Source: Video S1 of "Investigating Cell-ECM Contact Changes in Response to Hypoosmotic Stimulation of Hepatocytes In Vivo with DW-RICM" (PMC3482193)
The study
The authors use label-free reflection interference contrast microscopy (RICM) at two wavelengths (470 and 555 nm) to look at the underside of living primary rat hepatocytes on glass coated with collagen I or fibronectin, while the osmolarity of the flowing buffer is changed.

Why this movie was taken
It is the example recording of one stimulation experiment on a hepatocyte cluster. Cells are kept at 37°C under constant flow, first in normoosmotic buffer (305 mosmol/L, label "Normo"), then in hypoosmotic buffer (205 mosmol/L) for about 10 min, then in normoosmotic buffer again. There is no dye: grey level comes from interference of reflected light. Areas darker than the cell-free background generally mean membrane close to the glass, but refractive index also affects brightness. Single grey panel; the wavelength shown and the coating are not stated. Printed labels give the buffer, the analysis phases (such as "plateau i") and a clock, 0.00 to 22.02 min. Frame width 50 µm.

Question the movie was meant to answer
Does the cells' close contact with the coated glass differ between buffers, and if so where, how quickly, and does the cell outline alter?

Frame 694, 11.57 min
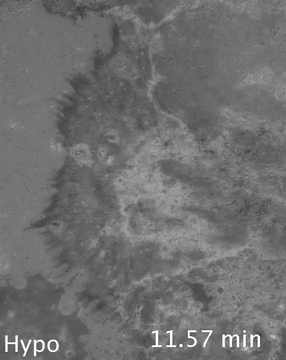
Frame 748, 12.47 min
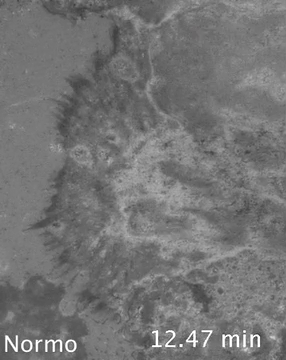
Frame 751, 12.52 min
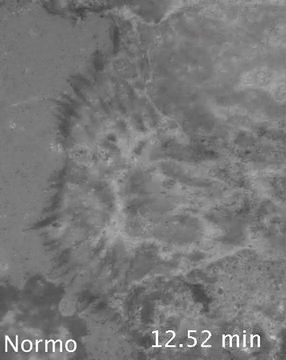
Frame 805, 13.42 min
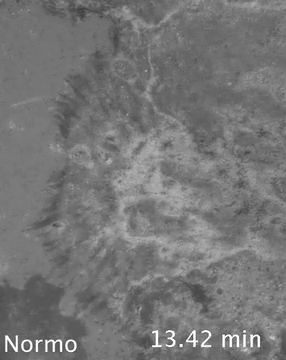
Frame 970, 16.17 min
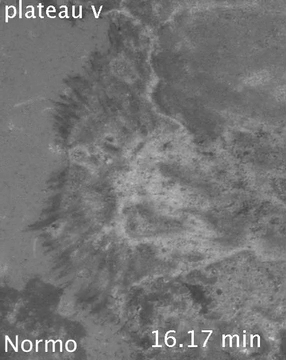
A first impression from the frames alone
Return to normal osmolarity gives the mirror-image lift, with a pale contour that travels out and back. Seen: after a similar delay of about 25 s, the band behind the edge pales past glass. Under the central cell a dark area grows behind a moving pale contour to about 11 µm, then the contour retraces its path within about 45 s. Inference: a contour going out and back fits membrane rising past the height of greatest reflection and descending. It gives an internal height ruler, and the opposite sign argues against one common flow or focus disturbance.

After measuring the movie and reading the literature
Cell underside may lift on osmotic recovery
When one cluster of swollen liver cells was returned to normal buffer, the band behind its edge turned pale while the middle of one cell turned dark for under a minute, most simply because the underside rose so far off the glass that the image turned dark again.

The deciding measurement, height from two wavelengths, cannot be made here: the movie carries one unstated wavelength, and there is no second movie. What follows is one return step in one cluster.

When the swollen hepatocytes go back to normal buffer, nothing changes for about 24 s; then the regions that respond do so together at frame 748. The band behind the free edge pales from 103 to 144. The centre of one cell does the opposite, from 144 to 112, below glass, while glass stays nearly flat. The central dark area reaches 174 um2 and is down to 19 um2 by frame 805. Central darkening is in 1 of 5 regions; three pale, and the two lower cells hardly change. The first reader's observation stands, except that the contour's outward path is unresolved and its left flank moves only 1.4 um.

In this microscopy brightness rises as membrane leaves the glass, passes a maximum and falls. A rise of all responding membrane would therefore pale low areas and darken those already near the maximum. Three tests favour this. Boundary pixels brighten, dip and brighten again: 548 after drift correction, against 0-63 in control windows. A resting dark island inside the pale ring brightened before darkening when swelling pressed the cell down, unlike band pixels of similar grey (+10.5 against -11.2), so it lay above the maximum. And pixels marked in that way darken on return more often than others (50% against 12%).

Some results go the other way. The island itself stays flat on return. Of nine marked clusters, four darken clearly, one slightly, one is flat and three pale. Double peaks occur in only 2.8% of steep boundary pixels, and the first peak is a single sample. Fixed texture loses contrast, so focus contributes. A see-saw, with the centre dropping, is thus less likely but not excluded. Central lift past the maximum is put at about 70%; heights are illustrative only, and water outflow as cause is inferred.

The paper reports the loss of contact on return and plots it for another cell, whose interior simply pales; its figures, table and text do not show central darkening. Kosmalska et al. showed in fibroblasts that water expelled on such a return is briefly trapped beneath cells and raises small, mostly central caps of membrane. What is left as new is one broader, label-free example in a hepatocyte. If the lift reading is right, a one-wavelength darker-than-glass rule would miscount the raised centre as contact (4.6% to 60% of that region); the authors' two-wavelength mask may correct this.

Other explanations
See-saw (centre moves down while the edge rises): gives opposite signs and would fit a flat island. Against: double peaks at the boundary, and pixels shown by the first step to be above the maximum darken on return more often than others (50% against 12%). About 17%. Two-wavelength test not possible.
Refractive index or contrast alone: shrinkage should make pale areas paler, but pale goes below glass and dark goes above it. May alter amplitudes. About 4% as sole cause.
Focus or flow: a real contributor. Contrast of fixed texture falls to 0.55-0.9 on glass, 0.69 at a tooth, 0.41 in the lower right cell, with drift up to about 0.6 px. Against it as sole cause: much of the loss remains at frame 850 while the core is back by 805, and two lower cells show almost no grey change. About 6%.
Video compression or crossfade: values at 748 exceed both neighbours and retreat is gradual. About 1%.
Upper-surface fringes of a thin cell: expected at thin edges, not under the body. About 2%.

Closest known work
PMC4490354 (opened at keyword passages), Kosmalska 2015, nearest. Same: return from hypo- to iso-osmotic medium makes the ventral membrane invaginate, mostly centrally, almost instantly, by expelled water confined at the substrate; resorbed in about 3 min. Different: fibroblasts, caps about 2 um wide seen by membrane dye. Left as new: one hepatocyte with a broad (about 11 um), label-free dark-centre excursion recovering in about 45 s.
PMC3482193 (source, opened): contact-area dip, without central darkening or height.
PMC8649806 (opened at keywords): poroelastic swelling, base fixed in the model; no basal lift in passages read.
PMC10579240 and PMC10787898 (not opened; search openings only): traction under osmotic shock; interference reflection during de-adhesion.

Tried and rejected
Lift everywhere: rejected, lower left and lower right regions hardly pale (0% and 4%). Long outward-travelling contour: not resolved. Focus loss as sole cause: rejected, but it contributes. Lateral drift as source of double peaks: not at the middle and strict thresholds. A brightness step at frames 694-700 precedes the label and the event. A short lower-left pulse at 751: direction unclear, unused. Absolute heights: not claimed. Ten searches (open papers' titles and abstracts) found nothing closer than Kosmalska.

